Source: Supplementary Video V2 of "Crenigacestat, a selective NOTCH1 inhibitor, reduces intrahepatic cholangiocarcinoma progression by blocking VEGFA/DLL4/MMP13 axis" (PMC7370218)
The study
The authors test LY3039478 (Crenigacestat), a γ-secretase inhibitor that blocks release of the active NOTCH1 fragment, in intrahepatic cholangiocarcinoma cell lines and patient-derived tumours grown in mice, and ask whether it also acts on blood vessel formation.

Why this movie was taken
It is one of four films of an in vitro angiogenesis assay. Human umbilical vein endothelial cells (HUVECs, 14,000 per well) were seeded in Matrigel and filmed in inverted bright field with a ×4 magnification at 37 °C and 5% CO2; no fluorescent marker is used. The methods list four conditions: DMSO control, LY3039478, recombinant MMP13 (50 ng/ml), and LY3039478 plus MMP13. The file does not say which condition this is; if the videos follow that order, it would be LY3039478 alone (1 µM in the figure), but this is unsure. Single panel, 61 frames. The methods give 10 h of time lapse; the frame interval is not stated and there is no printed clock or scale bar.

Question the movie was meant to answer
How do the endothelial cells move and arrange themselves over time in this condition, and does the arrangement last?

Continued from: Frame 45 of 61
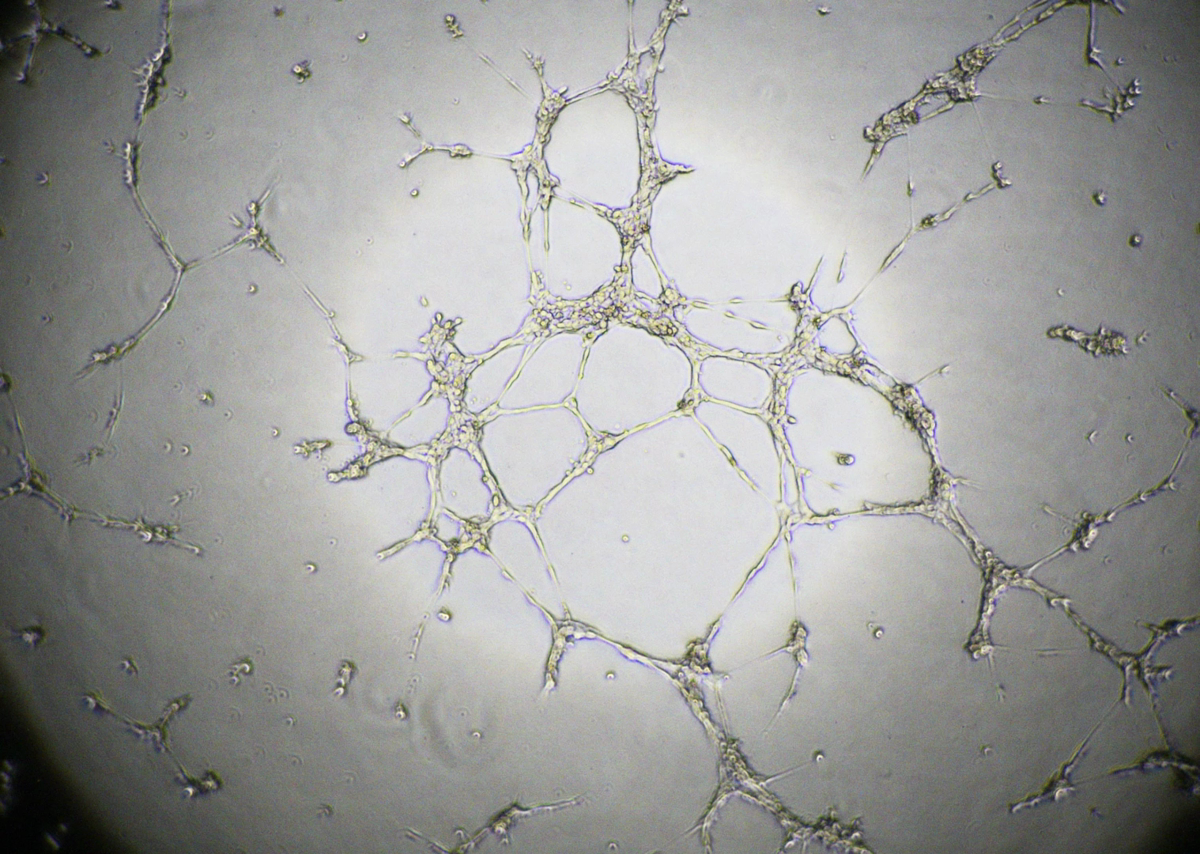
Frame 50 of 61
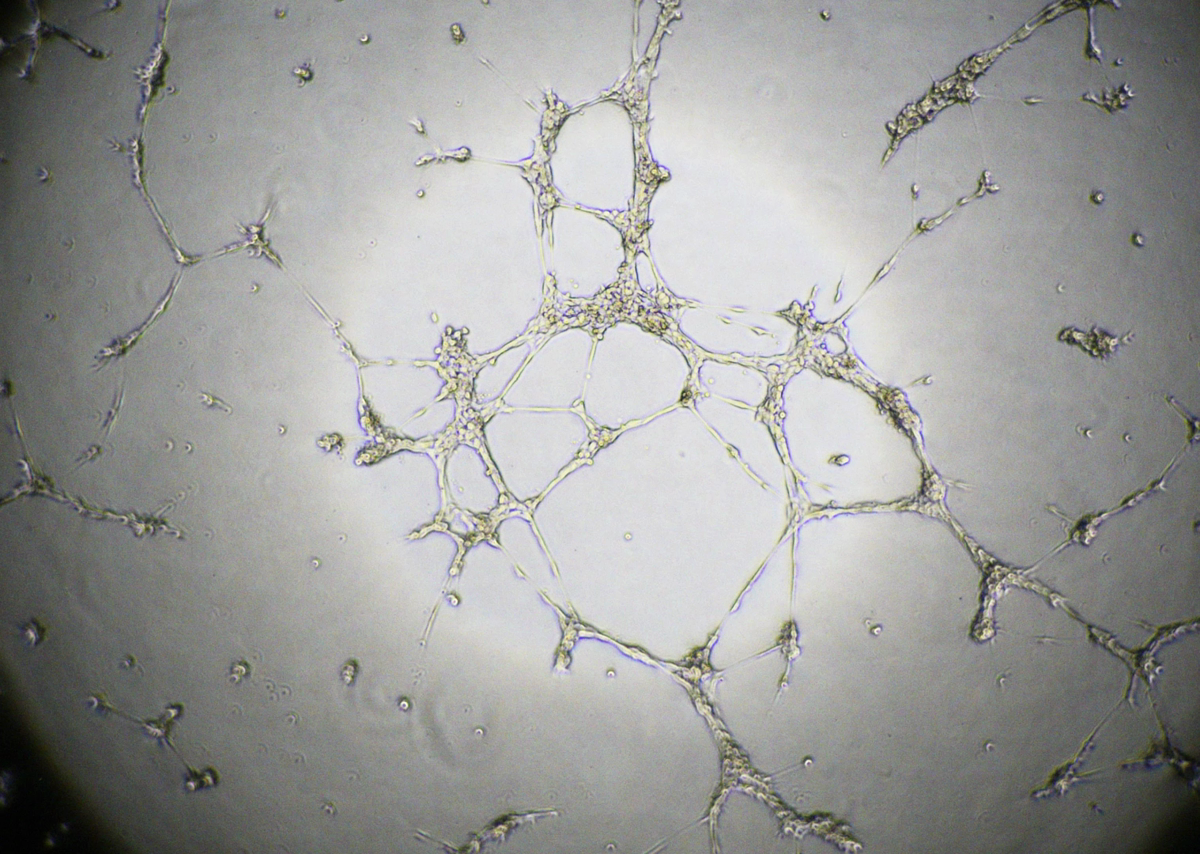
The HUVEC network keeps its fragile repairs while its core compacts. At the lower left, the lengthened cord and the spike from the bottom junction continue to approach, and by about frame 50 a fine process joins them. The parallel cord beside it goes the other way: its cells draw apart until only a faint strand links them. The strand crossing the largest gap still reaches the right-hand junction through a fine process, with no cell body bridging the last stretch. Contact can therefore be held by slender protrusions, though these are probably too weak to carry much of the pull of the thicker cords.

Inside the core, a vertical strand of the central three-way junction narrows to a thread, whereas the paired strands beside the right-hand mesh draw together and zip into one cord, thickening the network instead of losing a support. The upper central band thickens into a compact knot, and side spurs and the severed upper-right branch shorten, consistent with cells withdrawing into clusters. The outer left branch keeps a fine tie to the core. The main framework persists, and its slow simplification says nothing specific about Notch.

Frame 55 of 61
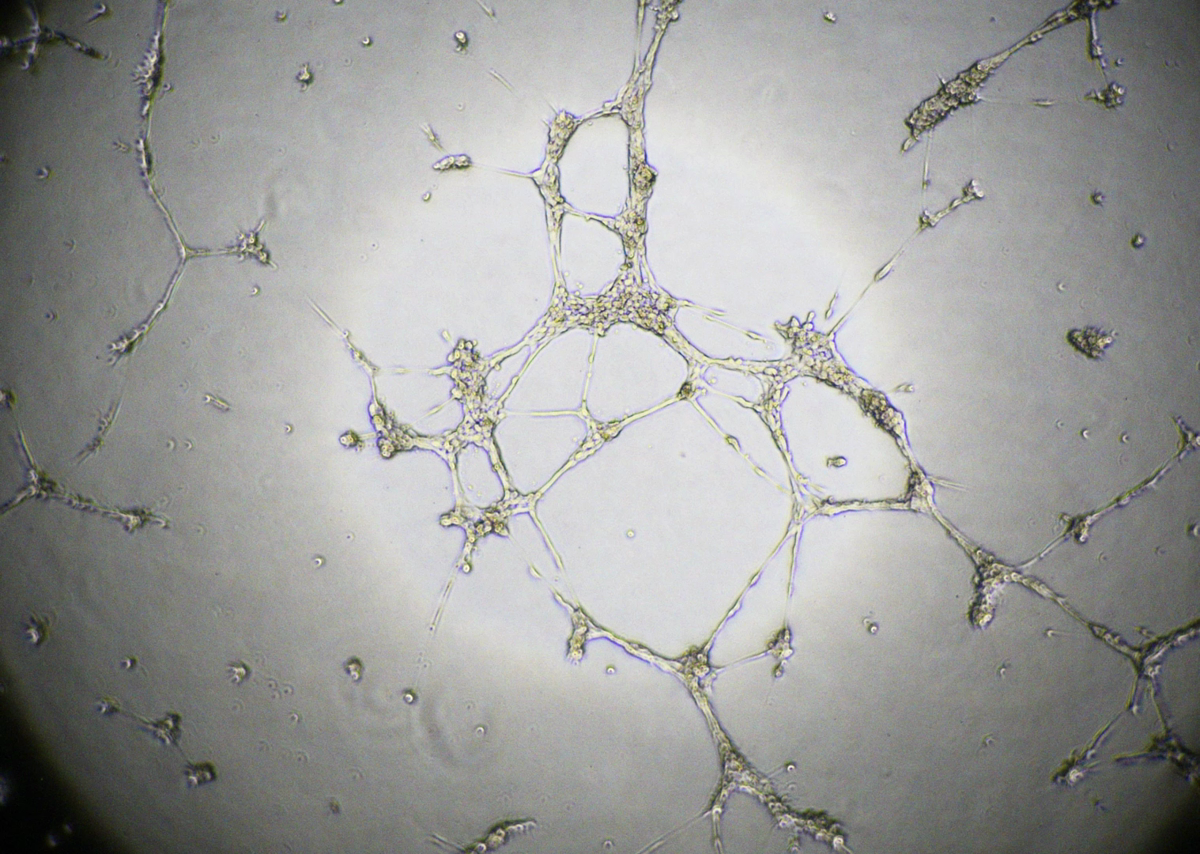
The HUVECs are still trading connections, and this time the core gains while its ties to the surroundings weaken. In the strand crossing the largest gap, cells advance along the fine process that already spanned it and reach the right-hand junction by about frame 53, turning a thread into a cellular link and dividing that space once more. The left side of the lower upper-loop also fills into a continuous cord, the small right-hand loop closes as cells crowd into it, and the thread in the central three-way junction holds, so thinning does not always lead to rupture.

The fine tie to the outer left branch parts near frame 53, leaving two facing ends as the left flank keeps drawing inward. At the lower left, the renewed cord holds by its fine process, but the parallel cord opens into a gap between its cells from about frame 52. Unsupported spurs on the left clusters shorten, and the severed upper-right branch retracts into a denser mass, consistent with actomyosin contraction without an opposing anchor. The cells thus remain motile and adhesive late in the film, but which treatment they received remains unresolved.

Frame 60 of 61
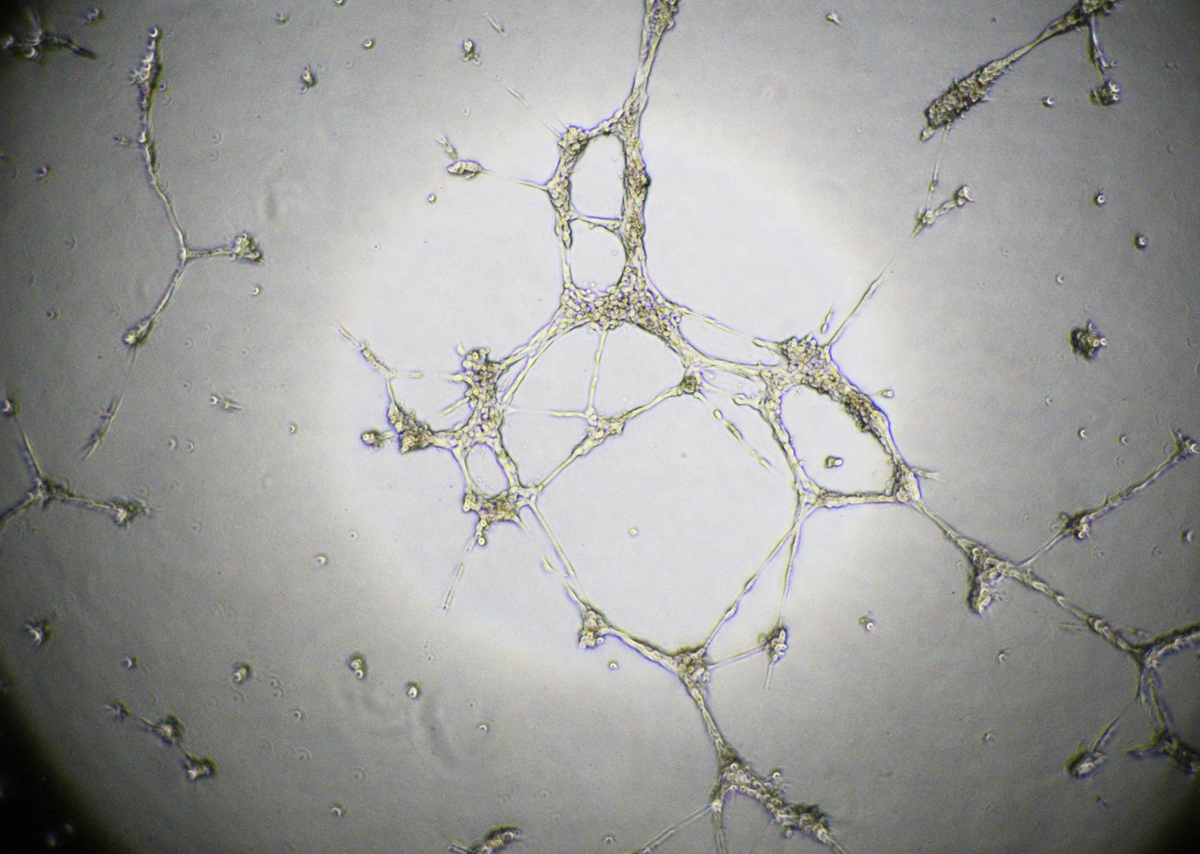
The HUVEC network approaches the end of the film still turning over its connections inside a core that contracts but persists. The strand that had divided the largest gap fails again: from about frame 58 its far end thins and draws back from the right-hand junction, and by frame 59 it also parts from the central node, leaving a small free chain of cells. A short neighbouring link recoils into a blunt end. These ties, one or two cells wide, probably yield to the pull of the thicker cords or lose their grip on the gel.

Other cells succeed: a fine strand from the upper central band reaches the right-hand cluster by about frame 58. At the lower left, inward movement of the flanks shortens the renewed cord, so its cells come close to the bottom junction, while the stretched parallel cord remains in pieces. That movement also narrows the small left loop and upper loops. A spur below the lower-left cluster parts from it by frame 60, and the upper-right chain thins.

Well-populated cords therefore persist, but individual thin links do not. Neither outcome alone can be credited to γ-secretase inhibition.

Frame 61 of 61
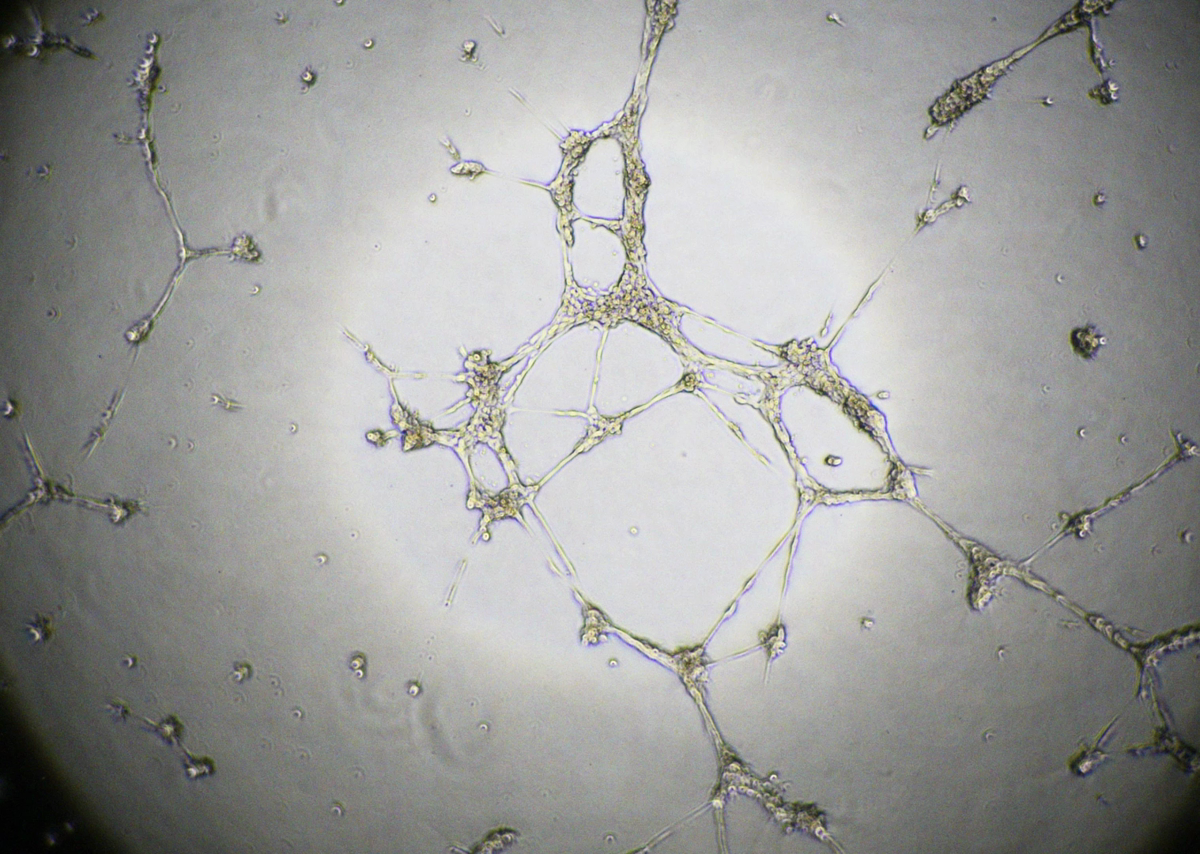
The HUVECs remain motile in the last interval, roughly 10 minutes if the film spans 10 h, and thin links are still being made and lost around a stable core. The strand that had parted from the central node is continuous with it again, so that gap was brief; a cell probably re-extended along the same path or restored its contact. Its far end still stops short of the right-hand junction, leaving the largest gap undivided. The fine strand from the upper central band now runs more firmly into the right-hand cluster, the freed spur below the lower-left cluster moves further off, and a one-cell strand between the upper-right mass and its outlying chain parts.

The left flank edges inward again, consistent with continuing contraction. The arrangement thus lasts to the end as a compact, coarsened network of thick cords, with outlying chains largely cut off. All four films of this assay end coarser than they began, so coarsening itself is not peculiar to this treatment. This well does end with the least connected network of the four, but with one well per film, different seeding and unconfirmed labels, a role for Notch inhibition stays unproven. Bright field cannot show signalling or lumens.

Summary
HUVECs on a basement membrane gel build a network by adhering, pulling and joining neighbours, and the same contraction probably later dismantles its weak parts. Times assume 61 frames span 10 h, about 10 minutes each. The cells start round and mostly separate (frame 1), elongate and align by frame 5 (about 40 min), and link into cords by frame 8 (just over 1 h). Sorting into a largely continuous central network is mostly done by frame 13 (about 2 h), too fast for division to matter. By frame 23 (about 3.7 h) cords both join and break. From about frame 25 (4 h) small meshes merge and cords thicken. Between frames 30 and 40 (about 5 to 6.5 h) the core draws inward and loses the upper-right bridge and other peripheral ties; by the end its two flanks are about a quarter closer together than at frame 30. Later, thin links repeatedly form and fail, or hold by fine processes alone, while crowded cords persist to frame 61. Actomyosin tension working against cadherin and integrin adhesion probably explains this. Actomyosin-driven matrix recruitment accompanies network formation on Matrigel in other work (PMC6327038), but bright field shows none of these molecules.

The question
The movie clearly shows how the cells move and arrange themselves in this well. They assemble from scattered cells into a connected mesh (frames 1 to 15), remodel it (frame 23), then coarsen and contract it (frames 30 to 61). The arrangement lasts only in part: a core of thick cords remains at frame 61, but many meshes and most side connections present at frame 23 are gone by frames 40 to 50, and slow contraction is still under way at the end. The three companion films also form networks and then coarsen, as do untreated HUVEC tubes, which form in 0 to 4 h, stabilise and degrade from about 8 h (PMC3013101). Coarsening is therefore not a sign of treatment by itself. This well does end as the most fragmented: its largest connected piece holds about half of the cell-covered area, against 70% or more in the other three. That would fit a drug that spares assembly but weakens persistence, if this is the LY3039478 well. It does not show it, because there is one well per film, seeding density and pattern differ, and the labels are unconfirmed. The film thought to be the control has only 21 frames, probably at a longer interval, and its cells are already spreading in the first one, so speed of assembly cannot be compared safely.

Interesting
1. Links are renewed along fine threads. The bridge beside the central mesh thins to a thread near frame 22 and cells rejoin along it by frame 32. In the largest gap, a fine process spans from about frame 42 and cells follow it to the junction by frame 53, before this link fails (frames 58 to 59). At the lower left, a cord broken at frame 37 closes its gap by about frame 50 and remains linked. The threads are visible; whether they are cell processes or aligned matrix is not. Labelled membrane with labelled laminin or collagen, and laser cutting of strands, would test it.

2. Cord population seems to predict survival. Crowded cords last, most failures are in links one or two cells wide, and severed branches shorten into dense masses (frames 40 to 61). Shared load or stronger contacts could explain this. I am moderately confident of the pattern, though position confounds it and some single threads survive. Tracking cord width against lifetime, with traction imaging and mild myosin inhibition, would separate tension from adhesion.

3. Dark, rounded cells appear within central cords (about frames 22 to 38). The most conspicuous stays in its narrowing space until the band closes around it, so prompt detachment is unlikely; dying, dividing or being squeezed out of the plane remain possible. Outlying cells also become rounded clumps after isolation. Confidence in any cause is low. Live caspase, membrane-permeability and nuclear markers would distinguish these fates.

